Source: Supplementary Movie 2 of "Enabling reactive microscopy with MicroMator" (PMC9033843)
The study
The authors present MicroMator, Python software that analyses microscope images during an experiment and lets the outcome change what the microscope does next. In budding yeast (Saccharomyces cerevisiae, BY4741-derived strains carrying the light-responsive transcription factor EL222), they use it to aim light at individual cells, which requires finding and following each cell while the experiment runs.

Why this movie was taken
It documents the image analysis module SegMator, which segments cells in bright-field images with a neural network (DeLTA, U-Net) and tracks them with TrackPy. Yeast are grown as a monolayer in a microfluidic plate at 30 °C under medium flow and imaged with a ×63 oil objective. Left: bright-field image. Right: the same image with the segmentation mask overlaid in cyan; cyan is computed by the software, not fluorescence. In the paper's control experiments bright-field images were taken every 3 min; the interval for this movie, its exact strain and any light stimulation are not stated. No clock or scale bar is visible in the frames supplied.

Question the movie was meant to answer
How well does the software's mask match the cells seen in bright field over the course of the recording?

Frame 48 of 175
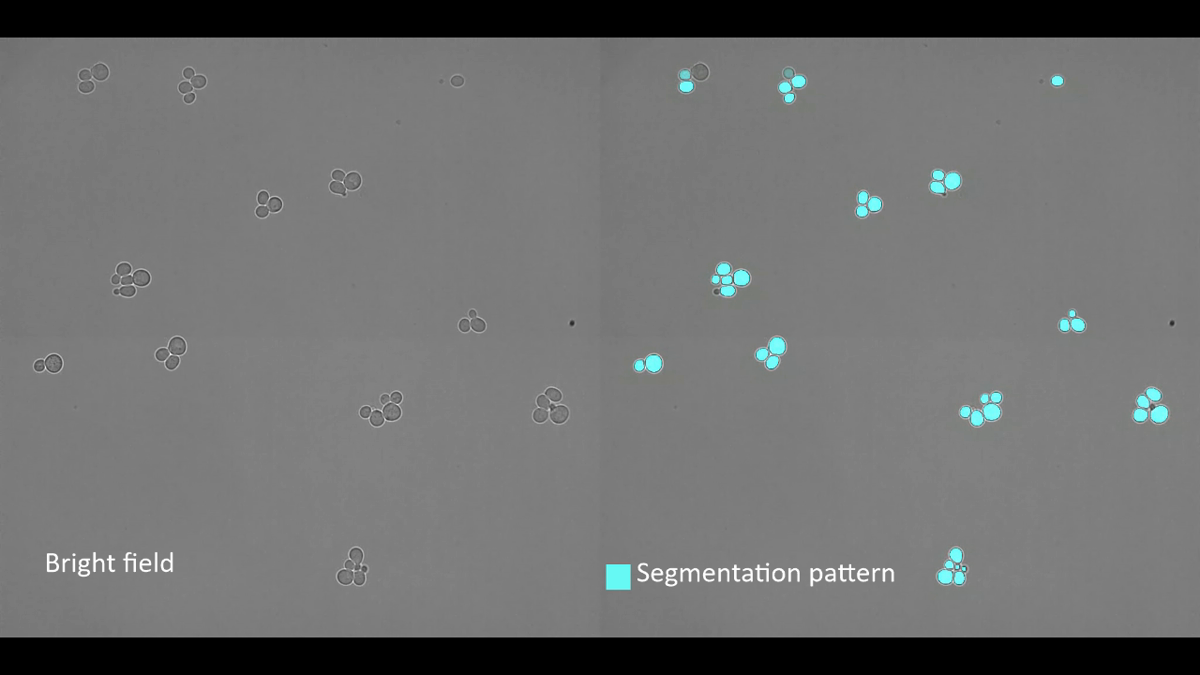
These budding yeast are growing as small, separate families, each probably founded by one or a few cells that were trapped in the shallow chamber and fed by flowing medium. In budding yeast, polarity proteins led by Cdc42 pick a site on the cortex, secretion is directed there, and a bud swells while the mother changes little in size. After division the smaller daughter must grow before it buds, and confinement keeps relatives side by side. The frame fits this early stage: most groups hold two to six cells of unequal size, one cell sits alone, and open space remains, so crowding is unlikely to limit growth yet.

The strain family carries EL222, which binds DNA under blue light. Supplementary Movie 3 shows these same families in the open-loop light experiment, but nothing here reports that response. The test is whether software can recognise each cell as an individual to be targeted. Bright-field contrast comes from the refractive difference between cell and medium, and the mask fills most cell bodies inside their bright rims, keeping touching relatives separate. Three cells near the upper edge differ: a large cell in one triplet has no fill, the top cell of the neighbouring group about a third of the usual strength, and the large cell's small neighbour about 70%. The strength rises in order from the top of the field, so it may reflect the numbers used to draw the cells rather than failed recognition. Small dark bodies beside the family of five filled cells and in two other groups are unmasked; they could be buds, dead cells or debris.

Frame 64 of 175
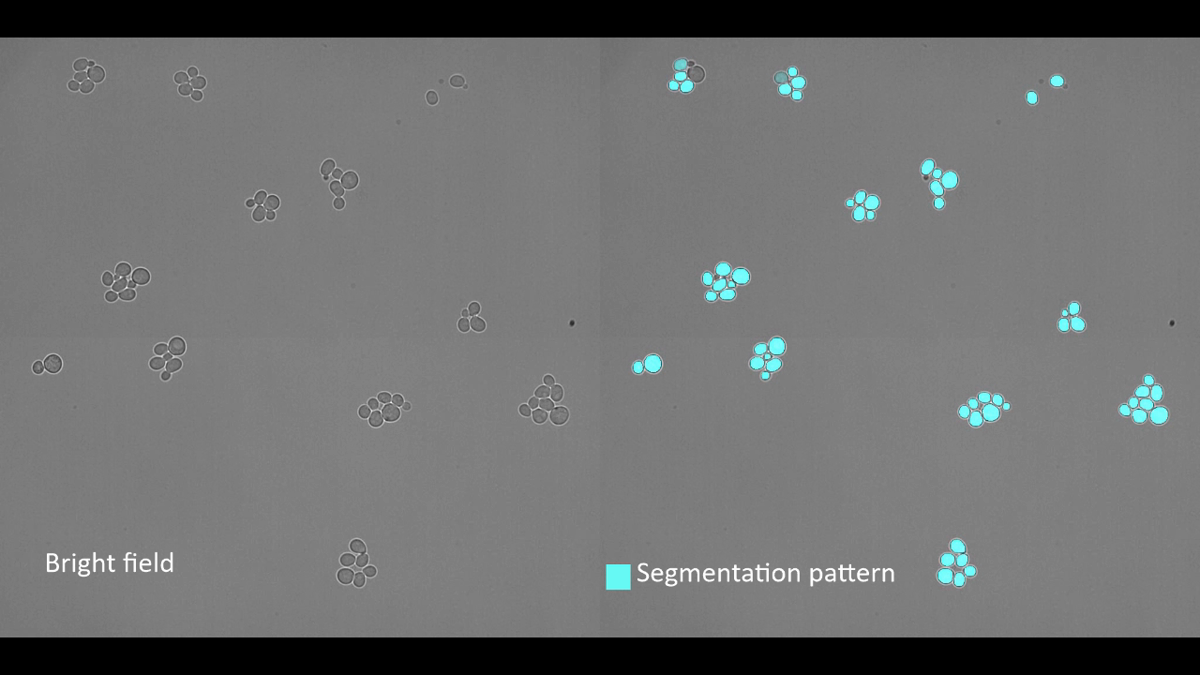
Most families are passing through a round of budding, each at its own time. In yeast, G1 cyclins bound to Cdk1 commit a cell to division and trigger Cdc42-directed bud emergence, and new material then goes mainly into the bud. That fits the small dark bodies that appear against cell edges and enlarge: in the central triplet two emerge within a few frames of each other, making five bodies, and other families gain one or more. The dark body beside the family of five filled cells grew in the same way, so it was a bud rather than debris or a dead cell. The lone cell starts a bud by about 62. The pair at the left edge gains no bud, and its cells may be slow or arrested. The second cell near the lone one appeared suddenly, nearly full-sized and detached, so flow probably delivered it.

The software usually masks buds a few frames after they become visible. The three unusual cells near the upper edge keep their absent, faint and intermediate fill as they shift, while new buds beside them are filled normally. A poor image of each cell would not easily hold three steady levels, so the fill strength probably belongs to the individual cell's label.

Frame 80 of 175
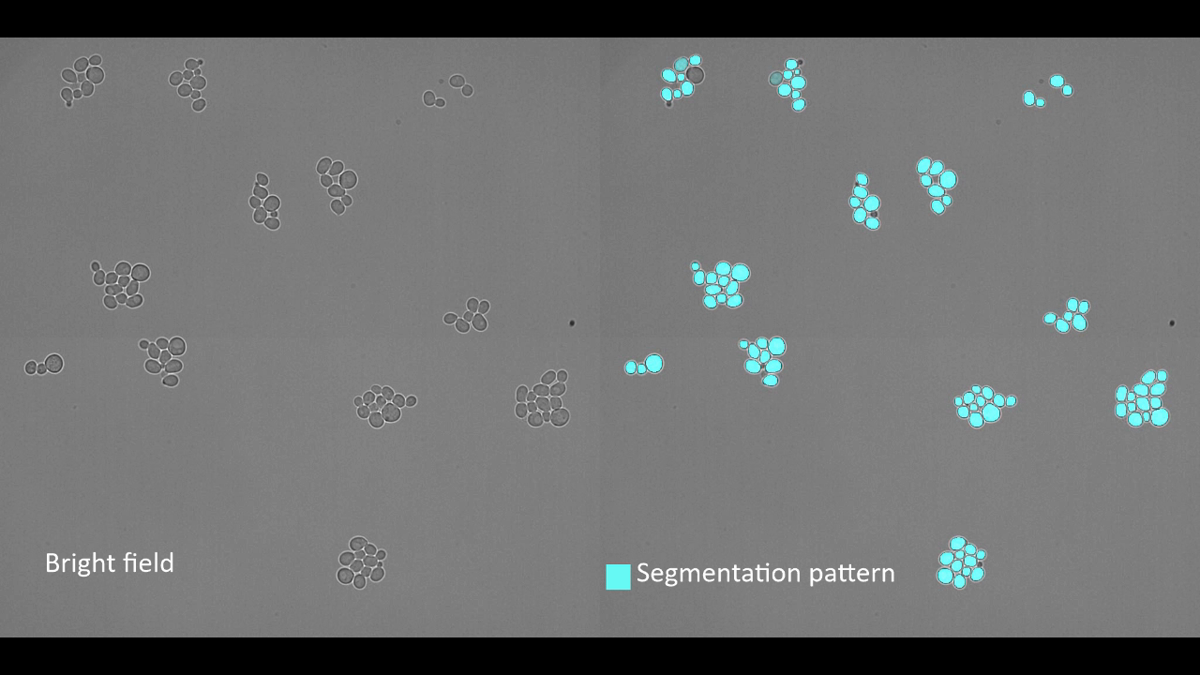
The families keep dividing, and bud growth is now rearranging them. Yeast cannot crawl, but turgor swells each bud against its relatives, so buds wedged inside a group push neighbours outward. That probably explains how the central family, after an inner bud enlarges, opens from a compact cluster into a column; its outermost cell swings into line between 72 and 74, too fast for growth alone, so flow or a slipping contact probably helps. Near the upper edge the lone cell's bud enlarges, and the recently arrived cell starts its own at about 70, showing that it is alive and cycling.

The left-edge pair is also cycling: from about 66 a bud grows at the contact between its two cells. This fits the axial pattern typical of haploid yeast, in which landmark proteins left at the last division site guide the next bud (PMC10617600), but one bud cannot prove it.

The mask still lags budding: a bud on the outer edge of the large left-hand family is visible at frame 72 but well filled only by 80. The large upper-edge cell stays unfilled and its two partly filled neighbours keep their levels.

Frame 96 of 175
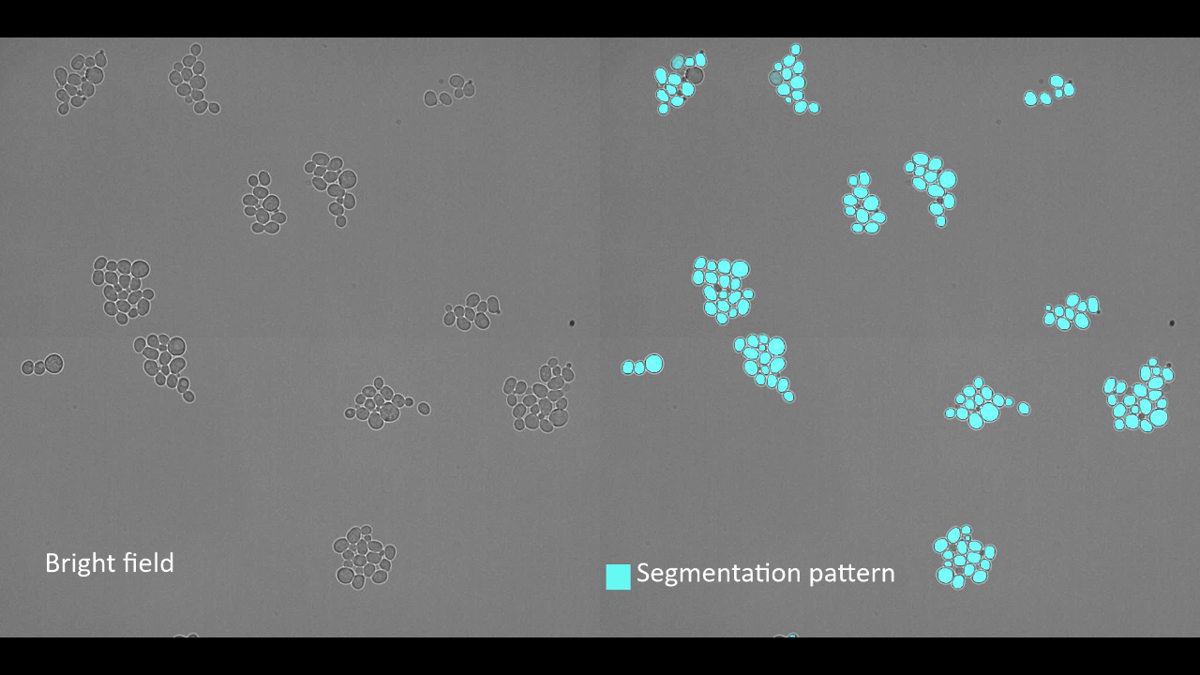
The families are still growing fast, and separation now shows as well as pushing. In yeast, Ace2 acting in the daughter switches on chitinase and other enzymes that digest the septum (PMC6181423), leaving relatives held together mainly by confinement. That probably explains the small outer cell of the lower-central family, which comes free between 85 and 86 and then stays nearby; so sudden a move needs flow or a pushed contact giving way, not growth alone. A new bud then appears on the family's side of the gap.

In the lower of the two large left-hand families, buds at and behind its tip turn the lower end into a chain. The outermost cell buds at its free end by about frame 82, so if its birth end faces the family, this weakens my axial reading. The left-edge trio gains no bud, and its two small cells only enlarge, fitting daughters that must grow before Start.

That tip bud is unmasked through 86 but filled by 88, and the freed cell is masked too. The large upper-edge cell stays unfilled and its two partly filled neighbours keep their levels as buds push around them.

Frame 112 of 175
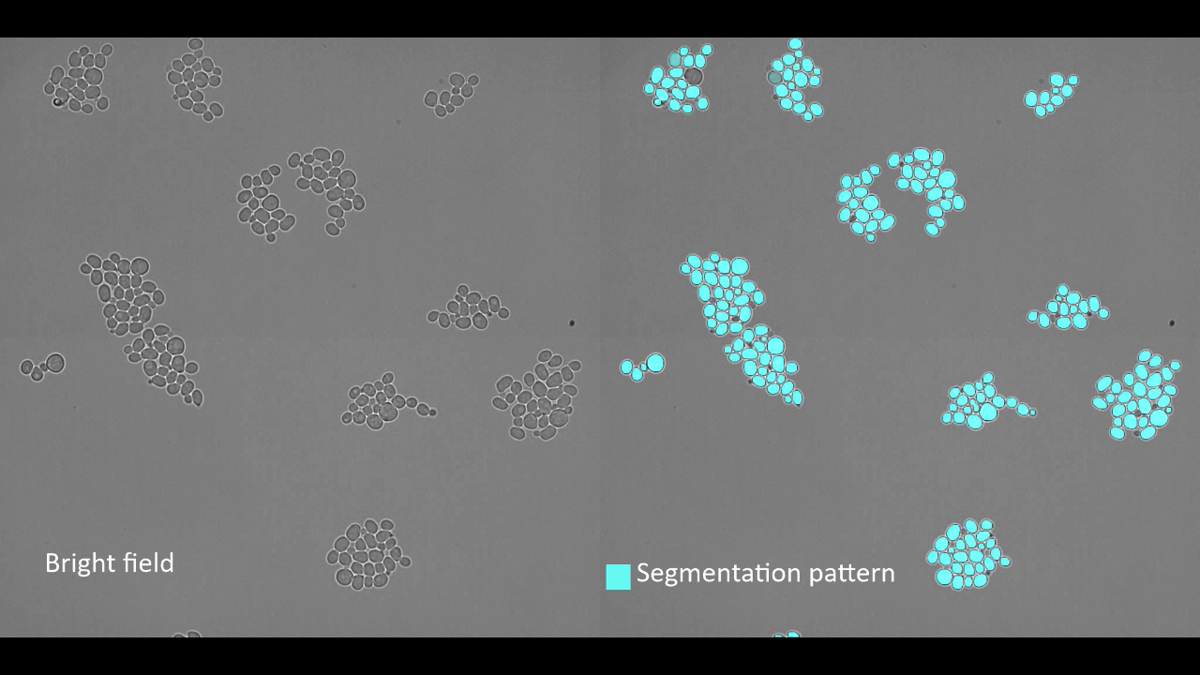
The families have grown enough to run into each other. Each new bud adds volume that displaces its neighbours, and buds along the facing edges of the two large left-hand families narrow the gap until they touch around frames 109-112. The central pair also approach through buds on their facing sides, but a gap remains. This is probably chance: if all belong to one strain, they share a mating type, and none forms a pointed mating projection.

The left-edge trio resumes budding: from about 103 a small dark body grows against the edge of the large cell, and the row bends as the middle cell is displaced. The freed cell's gap to its family closes, probably through bud growth, and it buds outward.

Where families meet, position no longer reveals ancestry, so tracking matters more. The mask keeps the touching cells apart, but full fill looks alike in almost all of them and so does not show their identities. A bud below the left central family is unmasked at 107, partly filled at 109 and better filled by 112. The three upper-edge cells still carry their own absent, faint and intermediate fill, as expected if their labels persist.

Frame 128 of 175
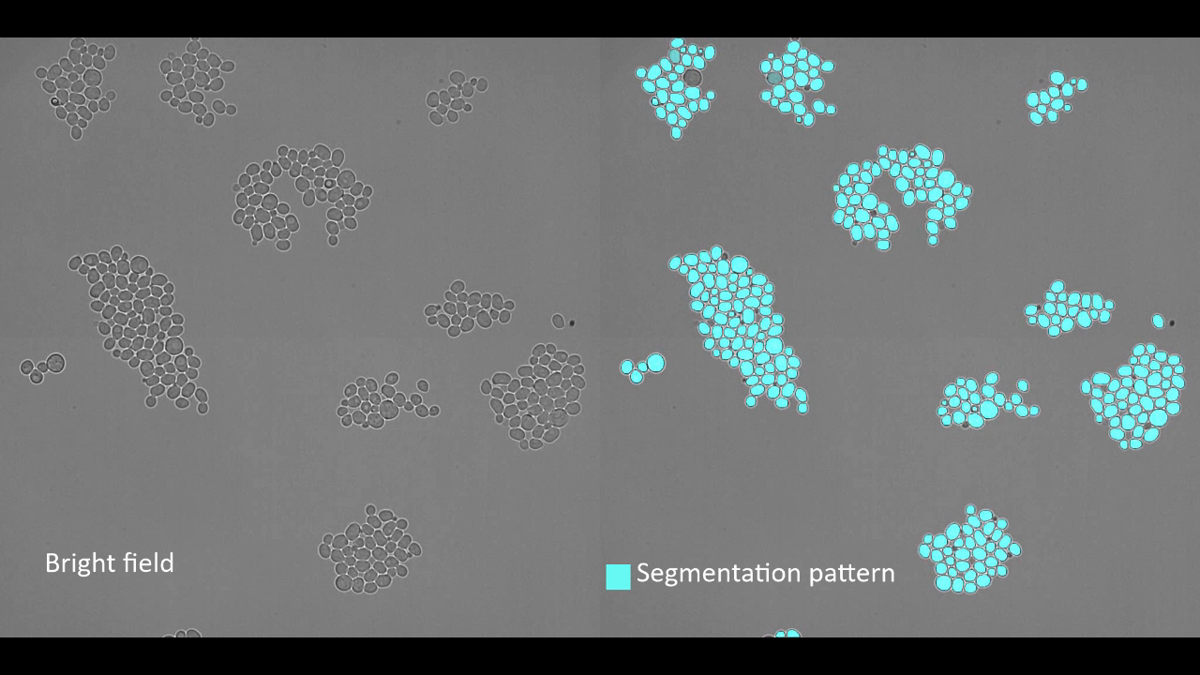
Budding has now merged the two left-hand families into one block and joined the central pair into an arch. In both, the driving process is probably turgor-powered bud growth pushing cells into open space. New cells thicken the left block's narrow waist until, by about frame 123, its seam is hard to find. The central pair meet through cells at their upper tips around 120-123, with open space still below. Buds continue to appear inside the packed block as well as at its edges, so crowding has not visibly stopped the cycle.

In the lower-central family, a small cell on the upper flank swings outward at 124 and at 125 a detached cell lies beyond the outer chain, which keeps its shape. The change is too fast for growth; a separated daughter was probably carried across by flow. A detached cell appears beside the right-hand families by 115, probably flow-borne, and shows no clear bud by 128.

The mask keeps most cells in the merged block distinct. The bud near the central junction is unmasked at 120-123 but filled by 125; the large upper-edge cell stays unfilled and its two partly filled neighbours keep their levels.

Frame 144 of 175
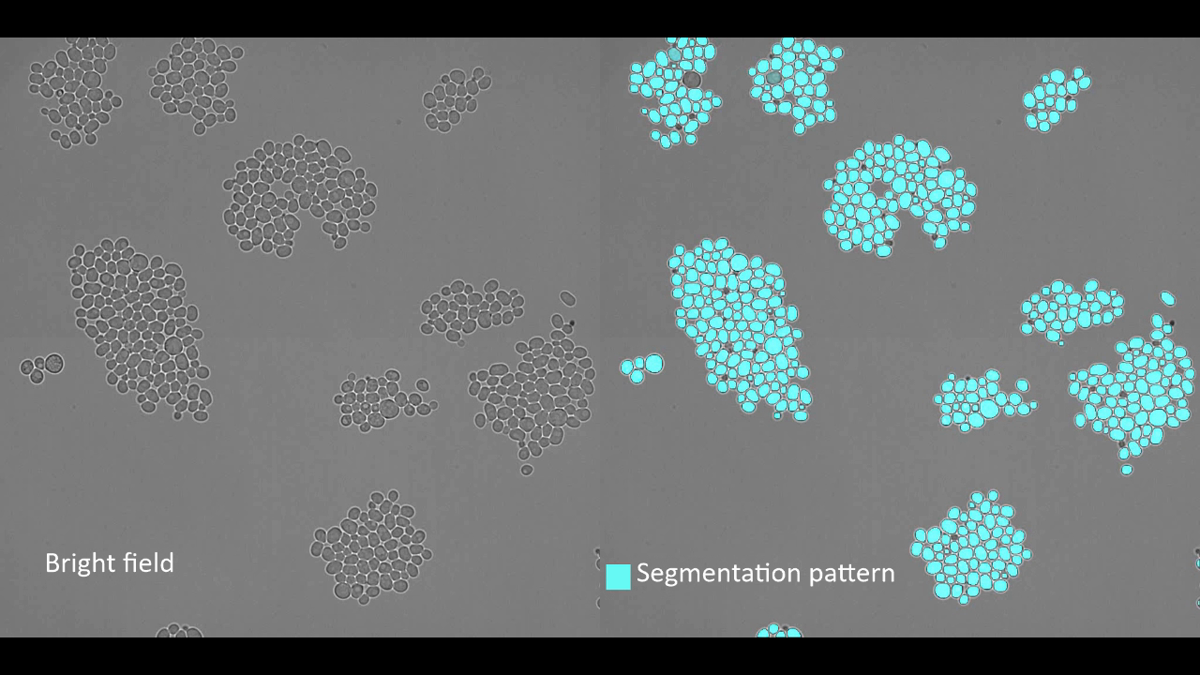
Budding now fills in the irregular outlines left by the mergers. Growing buds push neighbours into nearby space, so the left block changes from a slanting band into a broader oval. The arch thickens, and its facing arms meet around frames 139-141, enclosing a small medium-filled pocket above a narrowing notch. Small new bodies keep appearing and enlarging inside the left block, so packing still shows no clear sign of halting the cycle; medium probably reaches these cells through the shallow monolayer.

The left-edge group is the exception: its four bodies gain no clear bud while other families expand, so its cycle again looks slow, perhaps through ageing or damage. The cell that arrived beside the right-hand family buds by about 133, showing that it is alive, and the family's edge grows up to it by about 140. Another detached cell appears nearby by 136, and a small one below the family at 144, both too abruptly for growth; flow or slippage is likely.

A bud at the left block's upper tip is unmasked at 131-133, partly filled at 136 and filled by 139. The large upper-edge cell stays unfilled and its two partly filled neighbours keep their levels.

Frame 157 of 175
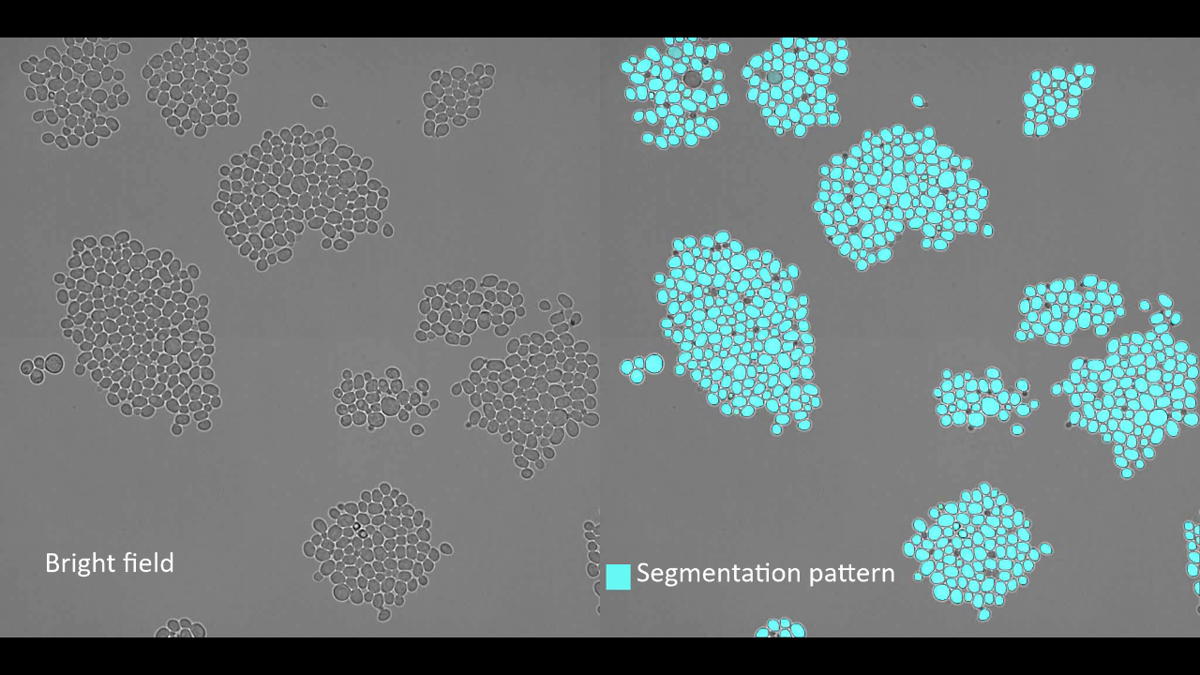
Bud growth is now packing the merged families more tightly as well as spreading them. In the arch, the medium-filled pocket shrinks and then closes between frames 151 and 153. A small cell on its rim enlarges, but the last step comes when a larger neighbour is displaced into the space, so pressure from expanding relatives probably forced it inward. The notch below becomes shallower but stays open. The left block broadens on both flanks, and numerous small dark bodies deep inside it, especially from 151, suggest that interior cells are still budding and getting enough nutrients.

The left-edge group still gains no clear bud and hardly enlarges, which strengthens the case for a slow or arrested cycle, although its cause remains unknown. Several loose cells appear together at 156, including one above the arch carrying a small dark body. Another, beside the left block, is slightly out of focus at 156 and gone by 157, direct evidence that loose cells are moving through the chamber, probably with the flow.

A bud on the left block's outer flank is unmasked at 151, partly filled at 153 and filled by 155. Packing has not obviously fused neighbouring masks, but new buds still lag; the large upper-edge cell stays unfilled.

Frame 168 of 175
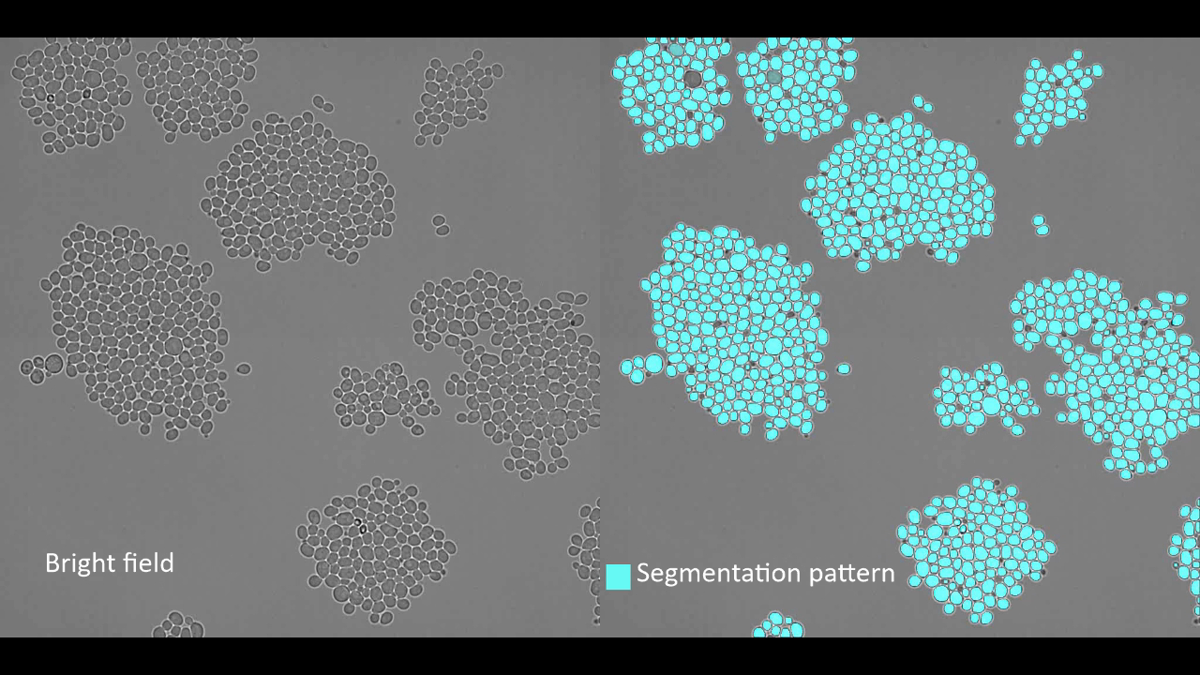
Bud growth is now joining the two right-hand families. Cells on their facing sides expand into the remaining strip, and by frames 164-166 the families touch, leaving medium between them nearer the free end. The projection below changes from a point to a broader, looser fringe around 164-166; slippage under pressure is likelier than new growth.

The arch's notch becomes shallower, and the left block's swelling flank comes up against the left-edge group by about 162. That group resumes budding after a long pause: from about 164 a small dark body emerges in the cleft between the large cell and its lower neighbour and enlarges steadily, still unmasked at 168. Its cycle is therefore slow rather than permanently arrested.

The dark body on the cell above the arch enlarges and is filled by 162, identifying it as a bud on a living arrival. Two more isolated cells appear by 161, probably flow-borne. One, below the upper-right family, has a nearly equal partner from 167 that was absent at 166, so the partner drifted in rather than budded.

A bud at the left block's upper tip is unmasked at 163-164 but filled by 166; the large upper-edge cell stays unfilled and its two partly filled neighbours keep their levels.

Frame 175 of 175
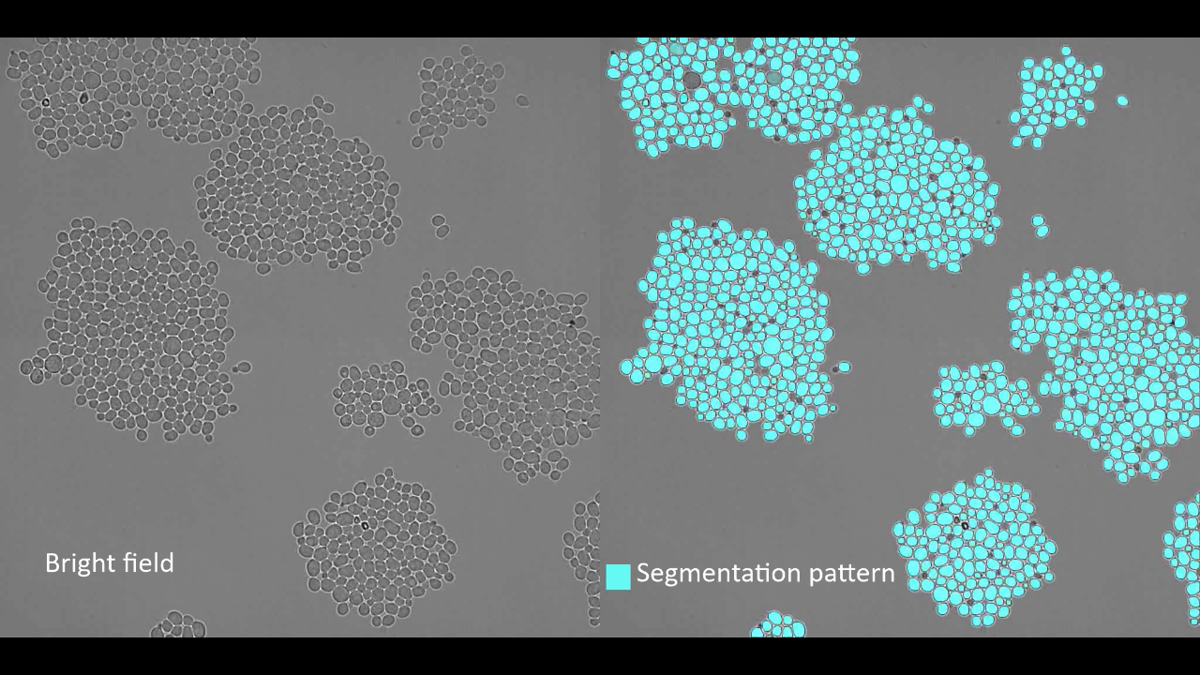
Bud growth is now joining the upper families into one connected patch. Cells on the arch's upper flank expand into the last strip of medium and meet the family above by frames 171-173; that family also closes with its neighbour near the field's upper edge by about 173-175. The arch's notch is nearly filled and its edge reaches the small pair above it, while the left block now encloses one side of the left-edge group. That group's new bud, beside its large cell, goes on enlarging and is filled from about 172. Many small dark bodies remain inside the packed blocks, so budding probably continues there, and total masked area has kept a doubling time near 30 frames to the end; neither space nor nutrients visibly limits growth.

The lone cell beside the left block gains a small body from about 168 that persists and enlarges, probably a bud. Another cell appears suddenly beside the upper-right family by 169, probably flow-borne.

The mask keeps most touching cells separate even as families join, but it leaves small buds unfilled, including the lone cell's at 175. The large upper-edge cell is unfilled to the end, and its two partly filled neighbours also finish at the levels they started with, consistent with labels that stayed on the same cells.

